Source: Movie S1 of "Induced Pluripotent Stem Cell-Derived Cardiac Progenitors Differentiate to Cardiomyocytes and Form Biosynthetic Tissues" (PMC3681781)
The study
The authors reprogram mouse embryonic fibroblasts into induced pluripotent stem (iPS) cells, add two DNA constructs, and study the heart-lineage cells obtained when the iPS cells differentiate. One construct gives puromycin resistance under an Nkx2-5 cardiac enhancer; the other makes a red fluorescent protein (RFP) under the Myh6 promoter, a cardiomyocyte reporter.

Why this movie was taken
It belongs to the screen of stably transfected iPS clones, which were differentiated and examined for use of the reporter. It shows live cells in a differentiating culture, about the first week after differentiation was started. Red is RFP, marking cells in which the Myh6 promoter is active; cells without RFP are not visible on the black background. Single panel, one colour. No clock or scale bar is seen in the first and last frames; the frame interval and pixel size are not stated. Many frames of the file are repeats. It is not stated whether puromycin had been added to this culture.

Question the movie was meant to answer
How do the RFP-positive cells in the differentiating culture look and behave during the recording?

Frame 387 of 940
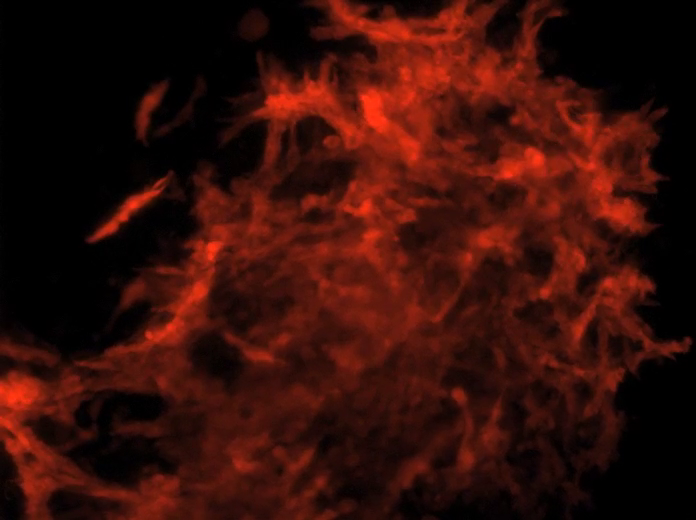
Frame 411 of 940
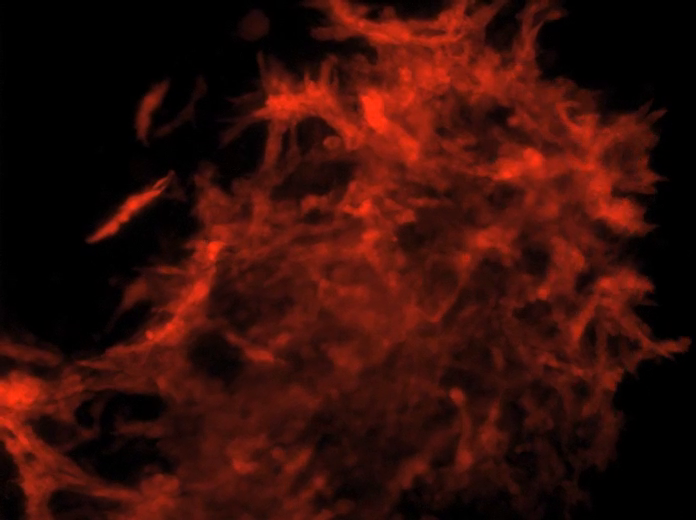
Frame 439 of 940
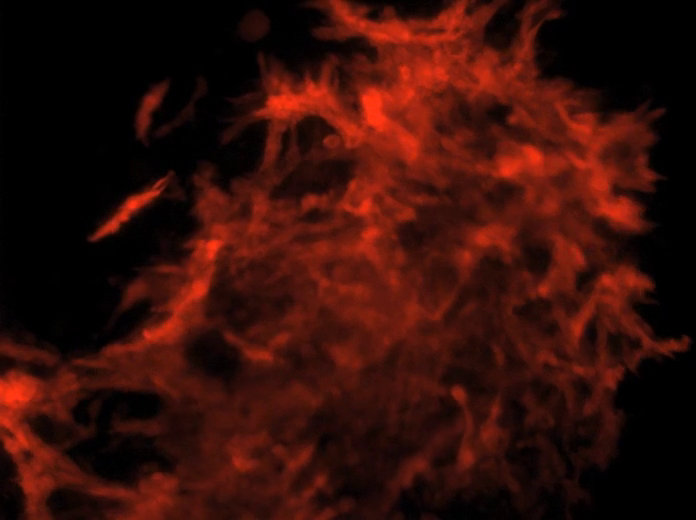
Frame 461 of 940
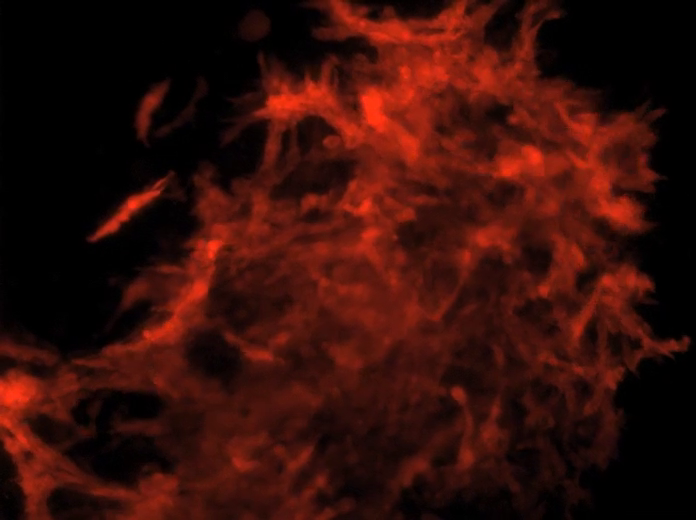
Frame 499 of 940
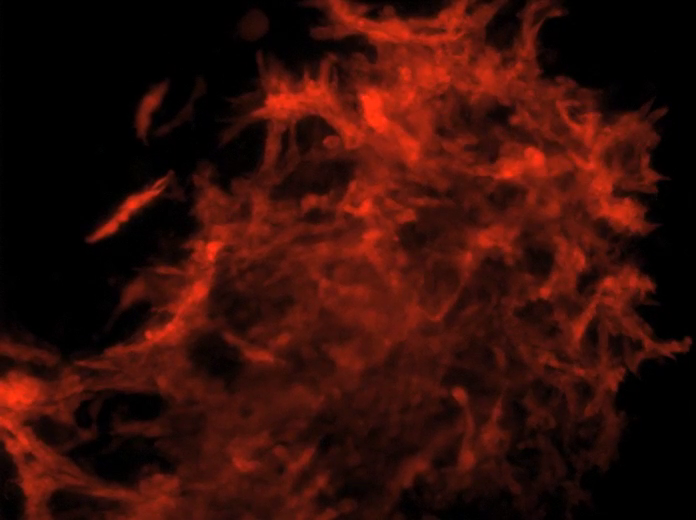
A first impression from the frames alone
A visibly separate RFP-positive cell shortens one-to-one with the mesh, but late. Seen: the cell shortens by roughly 2-6% with every one of the 42 mesh beats. In closely followed beats (439, 461, 483-487, 653, 743-745, 789, 899, 923) it is short or shortest while the outer flank is already recoiling, with no visible RFP bridge to the mesh. Both ends approach each other, and the inner end moves away from the mesh. Inference: a purely towed cell should follow the pull, so it probably contracts itself on a delayed trigger, perhaps through unlabelled cells or processes too dim to see. Established: fibroblast-like cells can conduct between separated myocytes with delay in models and co-cultures. A slow viscoelastic link is the main rival, and the lag is only a few file frames, near the sampling limit.

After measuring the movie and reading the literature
Outlying heart cell beats late after its colony
One spindle-shaped heart-lineage cell at the edge of a beating colony is first carried along and then shortens about a tenth of a cycle later, in all 41 beats measured, probably by contracting itself; what triggers it was not tested.

No test in this movie can show what triggers the cell: there is no calcium, voltage, brightfield or gap-junction block. What follows concerns motion of one cell.

Movie S1 shows a Myh6-RFP colony beating as a sheet, with a bright spindle cell just outside its left edge. The first reader reported that it shortens late at each beat and proposed delayed self-contraction.

The shortening is real. It occurred in 41 of 41 measurable beats, by 2.2 px, about twelve times resting noise. A separate measure gives 3% shortening with 1% widening and nearly constant RFP. The reported 6% is too high.

The lag is real but small. It is later than the right flank in 28 of 41 beats, tied in 13 and never earlier. Pooled over beats, half-rise comes 2.2 file frames after the nearest mesh edge (95% interval 1.75-2.75), about half a camera image. The neighbouring flank is itself 0.6-0.8 frame late. A second outlying cell is too noisy to count: later in 19 beats, earlier in 10.

The cell is not cleanly detached. A dim RFP-positive cell abuts its inner end and thins out just before the mesh. Ordinary delayed coupling therefore becomes easier to believe.

Active or towed? Early in the beat it is carried along. Later its outer end is still drawn in (40 of 41) while its inner end sits outward of rest (37 of 41), with the nearest margin back at rest. None of 236 overlapping sham pairs in the mesh combined late onset with such convergence, and smooth interpolation of mesh motion predicts at most half the shortening, too early, without the outward inner end.

Several measurements point the other way. Low-pass mesh motion fits shortening as well as a delay, and fits the outer end slightly better. Six mesh motions predict the inner end in held-out beats (R2 0.69) at least as well as its own mean curve, though shortening less well (0.60 against 0.79). The spike near the outer end also recoils slowly. I put active contraction at 75% and towing at 20%. Stretch triggering remains open.

I found no such lag in the paper's text or in the eight figures opened. Synchrony of separated myocytes through other cells has been known since 1969 (review), and fibroblast delays of 0.7-11 ms are measured (PMC3123623). At 1-2 Hz this lag would be 50-100 ms, but the frame rate is unknown. What is left as new is one motion record of a known kind, unreplicated: Movie S2 has no outlying cell.

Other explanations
1) PASSIVE VISCOELASTIC TOWING, about 20%. For: early bodily towing; low-pass and held-out six-motion fits above. Against: inner end outward in 37 of 41 beats; single-source low-pass fits it poorly (R2 at most 0.42); sham and surround-interpolation results; larger tow does not give larger shortening (rho -0.28, p 0.07), though peaks are poorly sampled, so this is weak.

2) ACTIVE CONTRACTION TRIGGERED BY STRETCH, about 15%. For: towing precedes contraction. Against: only the same weak lack of scaling. Not excluded.

3) ACTIVE, SLOW OR MASKED ONSET, NO CONDUCTION DELAY, about 10%. For: towing may hide the onset; slow tail. Against: half-rise is late and the width is only slightly larger.

4) INDEPENDENT PACEMAKING, under 2%: 41 of 41 beats followed across intervals 19-28 frames.

5) ARTEFACT (focus, tilt, compression, repeats), about 5%. For: about 2 px in a compressed file; a tilt of about 11-14 degrees could mimic it. Against: 12 times noise; width and RFP; neighbours in the same frames lag much less.

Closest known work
NEAREST OPENED: PMC3123623 (passages). Cardiomyocytes linked on chip by fibroblasts beat together with added delay: 0.7-6 ms through one fibroblast, 11 ms through two. Same: separated myocytes, 1:1, delayed. Differs: electrodes and designed contacts; here only motion of one accidental outlier, and if this movie beats at the paper's 1-2 Hz the lag would be about 50-100 ms (inference; frame rate unknown). Left as new: only the motion record of one such cell in a week-old mouse iPS culture.

PMC12909674 (review, passages): cites Goshima & Tonomura 1969 and Goshima 1970 (distant myocytes synchronized solely via non-myocytes), Rook 1992, Gaudesius 2003 (up to 300 um). Originals not opened.

Not opened, search listings only: PMC10891142 (model of fibroblast-mediated delay); PMC5797104 and PMC8313529 (mechanical entrainment/communication).

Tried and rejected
- Brightness or bleaching: integrated RFP constant within 1%.
- Repeated frames as the cause: margin, dim cell, spike and upper mesh lag by about 0-0.3 frame; flank and a dim upper strip by up to 0.8.
- Second outlying cell as a replicate: dropped (19 later, 10 earlier, 12 tied).
- Delay versus low-pass waveform: does not discriminate.
- Lag or amplitude against preceding interval: no relation (p 0.95, 0.57), but per-beat precision (SD 0.68 frame; margin control 0.56) is too poor for the null to count.
- Tow size against shortening size: rho -0.28, p 0.07; inconclusive.
- Left-strand x motion peaks late, but its areal shortening starts with the mesh (-1.7): late displacement alone is not late contraction.
- Eight literature queries.

